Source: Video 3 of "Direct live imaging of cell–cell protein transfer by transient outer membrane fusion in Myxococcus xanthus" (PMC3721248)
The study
Myxococcus xanthus is a rod-shaped, gliding, Gram-negative soil bacterium. Earlier bulk mixing assays reported that its cells can share outer membrane material, by an unknown mechanism that needs the traAB genes. The authors use time-lapse microscopy to study this at the level of single cells.

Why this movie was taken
Fluorescent proteins are continually made by the cells that express them, so the authors also used DiO, a small, diffusible lipid dye that intercalates in membranes and is present in a finite amount in each stained cell. DiO-stained cells were mixed with unlabelled cells and imaged on an agar pad. Left panel: phase contrast, showing all cells. Right panel: DiO (green) fluorescence of the same field in pseudo colours, where blue is low and yellow-green is high. Pictures were taken every 30 s. No clock or scale bar is visible in the frames. The caption refers to Figure 3A, but the text links this video to Figure 2C,D.

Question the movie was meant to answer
How does the DiO signal in stained and unstained cells behave over time, and how does this relate to the cells' positions relative to one another?

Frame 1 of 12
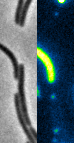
Myxococcus xanthus cells are long, flexible rods that glide over surfaces and often line up side by side, so their outer membranes can meet over long stretches. As in other Gram-negative bacteria, that outer membrane lies outside the periplasm and inner membrane. Earlier mixing assays showed that outer membrane material passes between cells, requiring traAB; in other work, TraA is described as a cell-surface protein that recognises a matching partner (PMC3820747). DiO tests whether membrane lipids also move. Because the dye is finite, real transfer should dim the donor as the recipient brightens, whereas new synthesis could not explain a gain.

At the start, the donor is heavily loaded: DiO fills its visible length fairly evenly, as expected for a dye free to spread in a membrane. Its end already overlaps the pole of an unstained cell, flank to flank, over a short stretch. That neighbour, the cells aligned further along it and the separate pair beyond stay near background, apart from small spots that may be dye particles or fragments. So the cells are touching or nearly so, yet no exchange is detectable. Either contact is recent, or proximity alone is not enough; one frame cannot decide. The separate pair does not touch this donor, but it is not a clean no-contact comparison: a very bright dye source, perhaps the end of another stained cell, lies against the pair at the edge of the view.

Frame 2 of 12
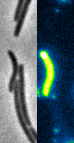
The cells are rearranging by gliding faster than any DiO is passing between them. The donor has advanced along its neighbours and brought its trailing pole into view. A second unstained cell has slid the opposite way along the first, so its pole now wedges beside the donor's leading end, which bends outward around it. The donor now overlaps two cells, although a small gap has opened beside the first. On agar, M. xanthus cells often move individually by Agl–Glt-powered gliding, probably the motor here, though type IV pili cannot be excluded. In the separate pair, one cell has also slid ahead of its partner.

DiO still fills the donor strongly, brightest at the newly visible rear pole, perhaps because extra membrane or bound dye lies there. Both neighbours remain near background, so no transfer is detectable. The new contact is short and recent; brief touching does not spill dye instantly, but slow exchange below detection remains possible.

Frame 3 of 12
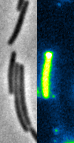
The unstained middle cell, which had only wedged its pole beside the donor, has glided on between the donor and the outer neighbour until its front pole is nearly level with the outer cell's; its rear pole has come into view behind it. The donor barely advanced but straightened against this cell, so they now lie flank to flank along roughly two-thirds of the donor's length. That greatly enlarges the membrane area over which TraA-type partners could meet, while the middle cell now separates the donor from the outer neighbour.

DiO still follows only the donor's outline, with the same bright rear pole, and the middle cell stays near background. So even broad contact, when recent, does not pass visible dye at once, and passive spillage on touching looks less likely; a slow or delayed step could still follow. From the separate pair, one cell has glided to just short of the donor's rear pole, so it may soon stop serving as a non-contacting comparison.

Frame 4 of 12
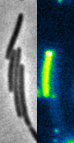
DiO may now be entering the middle cell, the first hint of transfer in this movie. That cell has glided on until its front pole lies just past the donor's rear pole, so the donor's whole length is now flanked by its membrane, while the donor and outer neighbour have barely moved. A faint signal, slightly above background, follows the middle cell beside the donor and continues along its rear part, beyond the donor's front end. Glare from the donor could explain the first stretch, but less easily the second.

If real, this suggests lipid crosses somewhere along the shared flank and then spreads within the recipient's membrane, after a delay that could reflect TraA-type partners engaging; in other work, TraA clusters form within about 30 s of contact (PMC6626042). The donor's body, steady until now, has begun to dim by roughly 6%, the right direction for a finite pool starting to be shared.

The cell from the separate pair has glided onto the donor's opposite flank, overlapping its rear pole. It remains dark, so it is now a second, very recent contact with this donor.

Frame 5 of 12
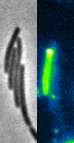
DiO has now clearly entered the middle cell, strengthening the tentative reading of the last note. Signal beside the donor has risen well above glare, and it reaches past the donor's rear pole along the stretch the middle cell has just pushed forward, with a fainter trace in its rear part. Dye therefore probably crosses along the shared flank and spreads laterally in the recipient's membrane. The donor's body has dimmed further while its rear pole stays bright, as expected if a finite pool is being shared. A stationary dye deposit well away from the donor has not faded, so photobleaching probably explains little of the loss, although an aggregate may bleach differently from dye in a membrane.

The middle cell kept gliding while loading, so transfer does not require the pair to stay still. TraA-type partners bringing the outer membranes together, perhaps to fuse, would fit, but this movie does not identify the connection.

The newer contact has slid along the donor's opposite flank, covering over half its length, yet remains dark, again suggesting a delay. Any trace in the outer neighbour is too faint to call.

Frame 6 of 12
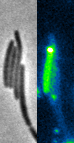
The middle cell is now acting as both recipient and probable relay. Its DiO signal runs the length of its shared flank with the donor and into the front end it has glided beyond the donor's rear pole, so dye is spreading, or being carried, within its membrane well away from the contact. The donor's body has dimmed again as its neighbour holds this label, which fits a finite pool being shared, with some bleaching possible. Its rear pole stays intense, perhaps because some dye there is trapped in a less mobile deposit.

A faint signal now also follows the outer neighbour, including its curved stretch beyond the middle cell's rear pole. Since the middle cell separates it from the donor, the likeliest route is donor to middle cell to outer neighbour; serial passage through cells is known for toxins carried by outer membrane exchange (PMC5562445). Dye left by earlier donor contact could contribute. So could a bright source beside its far end, but that source was already there before this gain and the label is no stronger toward it.

The newer contact has glided until it flanks the donor's whole length, yet shows no uptake separable from the donor's glare. Contact area alone therefore does not set when transfer becomes visible.

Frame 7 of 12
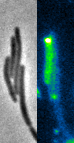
The donor is still paired with the middle cell while changing direction. Its bright former rear pole now leads, and its other end follows by a similar distance, so the whole rod has moved by about a quarter of its length. Over the last few frames it had only crept this way, slower than the middle cell, as a dragged cell might. Now it moves about twice as far as the middle cell, so simple dragging is unlikely; a reversal is more probable, which M. xanthus does by switching the polarity of its motility proteins.

The donor's body has dimmed further while the middle cell holds its label along its length. The two are becoming less unequal, mainly because the donor is losing dye; allowing for glare, the middle cell is still at roughly half the donor's level. The connection, if still open, tolerates sliding. The outer neighbour's curved stretch is also slightly brighter, well away from the donor, which strengthens the relay idea.

The newer contact kept gliding the opposite way, and its front half has peeled away from the donor. It is still dark where glare no longer hides it, so its long flank contact produced no detectable transfer. The middle cell showed dye after a broad contact of similar length, so shortage of time alone is a weaker explanation than a productive junction never forming.

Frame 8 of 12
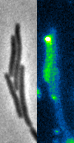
The newer contact has now almost left the donor without taking up detectable dye. It has glided about a third of its length further, so only its trailing pole still sits beside the donor's non-bright end. Nearly its whole body is clear of the donor's glare, and it remains at background. This strengthens the earlier reading that flank contact alone does not transfer lipid. Contact may have ended before a junction matured, or the cell may be an incompatible partner; its single passage cannot separate these. Its leading pole now lies beside the outer neighbour, a new and weakly labelled contact.

The donor has nearly stalled, while the middle cell glides on along its flank and keeps its DiO. The donor's body is perhaps slightly dimmer, and the outer neighbour's curved stretch slightly brighter, consistent with continued sharing and relay. The bright spot near the middle cell's rear pole barely moved as that pole advanced, so it is probably a surface deposit rather than dye taken up by the cell.

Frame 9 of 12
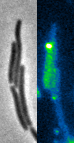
The donor has resumed gliding the way it first travelled, now with its bright pole trailing, which suggests a second reversal after the stall. The middle cell advances in the opposite direction, so the labelled flanks shear past each other without visibly separating. This exposes more of the middle cell's front end beyond the donor's glare. DiO is present there, well above background, supporting spread through the recipient's membrane. This stretch is about half as bright as the donor's body and much like the outer neighbour's curved part, so the membranes have not reached a common level. The two recipients' similar levels fit a relay, but do not prove it.

The newer contact has cleared the donor, leaving a small gap, and remains near background. It now lies along the weakly labelled outer neighbour, again without detectable uptake, though this source offers little dye and the contact is recent.

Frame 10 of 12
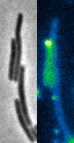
The donor and middle cell have started moving together. The donor now glides with its bright pole leading again, the same way as the middle cell but only about half as far. This could be a third reversal, but so small a shift could also be passive drag by the faster cell, and an adhesive or membrane link would favour that. Their far ends are now nearly level, so the middle cell still flanks the donor's whole length.

The donor's body is slightly dimmer, while the middle cell keeps a low, fairly even DiO level along its exposed front, now longer than before. That fits a finite lipid pool spreading within the recipient, though bleaching may add to the loss. The outer neighbour stays put and keeps its faint label, although its overlap with the middle cell is shrinking, which leaves less room for relay.

The newer contact glides on along the outer neighbour, still near background. The spot left behind by the middle cell stays fixed, supporting a surface deposit.

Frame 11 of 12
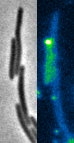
The middle cell is carrying its acquired DiO out of the shared contact zone. It has glided well forward while the donor moved only slightly the same way, so its rear pole now sits short of the donor's far end. Such unequal movement argues against a rigid link and weakens the drag idea from frame 10. If a membrane junction remains, it must be fluid, or break and re-form as the flanks slide.

The exposed front of the middle cell is longer yet keeps its low, even DiO level, as expected for dye held in a fluid membrane. The donor's body shows no clear further loss, so net exchange is now slow or below detection. The outer neighbour keeps its faint label although its overlap with the middle cell has roughly halved, so that label does not depend on the overlapping stretch.

The newer contact continues to slide away along the outer neighbour, still near background. Another cell's pole has advanced beside the outer neighbour's far end, without visible DiO.

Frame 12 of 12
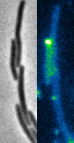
The middle cell is gliding away with the DiO it acquired. It has advanced again while the donor's leading pole held nearly still, so it now flanks only about two-thirds of the donor, and its rear pole barely reaches the outer neighbour's front pole. Its growing free stretch keeps a low, even label, and the outer neighbour stays similarly labelled although the probable relay contact is almost lost. Both therefore seem to hold dye in their own membranes, though the middle cell never fully separates from the donor.

The donor's far end has bent into the vacated space, almost touching the outer neighbour. This may be a flexible rod relaxing, or adhesion pulling it in. The donor's body looks slightly dimmer, from sharing, bleaching or both.

The newer contact has nearly stopped and still shows no clear uptake. Overall, lipid dye passed after sustained contact in some pairs but not detectably in every one. The movie cannot show whether TraA or membrane fusion was responsible.

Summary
*Myxococcus xanthus* cells glide as flexible rods, and their outer membranes can touch along their flanks. Assuming the frames are consecutive (30 s apart), the movie lasts 5.5 min. The donor starts heavily loaded with DiO among unstained cells. An unstained middle cell slides along it between 0.5 and 1.5 min. DiO is faintly detectable in the middle cell by 1.5 min, when the donor's body first dims, and clear by 2 min. The donor's body then loses about half its signal above background by the end, while its rear pole stays bright. The label persists as the flanks slide and the donor appears to reverse (about 3 to 4 min). From 4 to 5.5 min the middle cell glides partly clear, keeping a low, fairly even label in its free stretch, so the dye spreads within its own membrane. The outer neighbour gains dye gradually from about 2.5 to 4 min, then levels off. A relay through the middle cell is the likeliest route: the gain follows the middle cell's loading, whereas a bright source near the outer neighbour's far end was present from frame 2 without an early gain and the new label was not stronger toward it. The route is not proven. A passing cell flanks the donor yet stays dark.

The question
The movie answers this partly. The stained cell's body dims progressively (compare frames 1, 4, 7 and 12), while the closely aligned middle cell gains DiO after flank contact (tentatively frame 4, clearly frame 5) and keeps it in its exposed front (frames 9 to 12). Because the dye is finite and cannot be synthesised, the gain means transfer, which goes with close side-by-side alignment. Alignment does not guarantee it: the passing cell flanked the donor in frames 5 to 7 and was still dark in frames 8 to 9. A stationary dye deposit barely fades up to frame 8 and only modestly after, so bleaching probably explains little of the early loss but may add to the late loss. Glare hides levels in overlapping cells, and no transfer machinery is tested.

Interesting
1. The passing cell takes up no detectable DiO despite extensive contact, although the middle cell showed dye after a broad contact of similar length. It may not form productive junctions, or contact time may vary between pairs. The darkness is fairly sure, the cause unknown. Score many contacts by duration, and mix differently marked wild-type, Δ*traA* and Δ*traB* cells.

2. The donor's bright pole persists while its body dims. It may hold aggregated dye, attached debris or a less mobile membrane region. Its persistence is clear, though its signal is saturated so its loss cannot be judged; its nature is a guess. Bleach the pole and follow recovery at lower exposure, alongside an outer-membrane lipoprotein marker.

3. The donor stays brighter than the middle cell to the end, by roughly half again or more after allowing for glare, although they remain in contact. DiO in the donor's inner membrane might be unshareable, or the junction may close or conduct slowly as the cells slide. The inequality is fairly sure, the explanations speculative. Compare inner- and outer-membrane reporters, and bleach one partner at successive times to measure exchange, with isolated stained cells as bleaching controls.

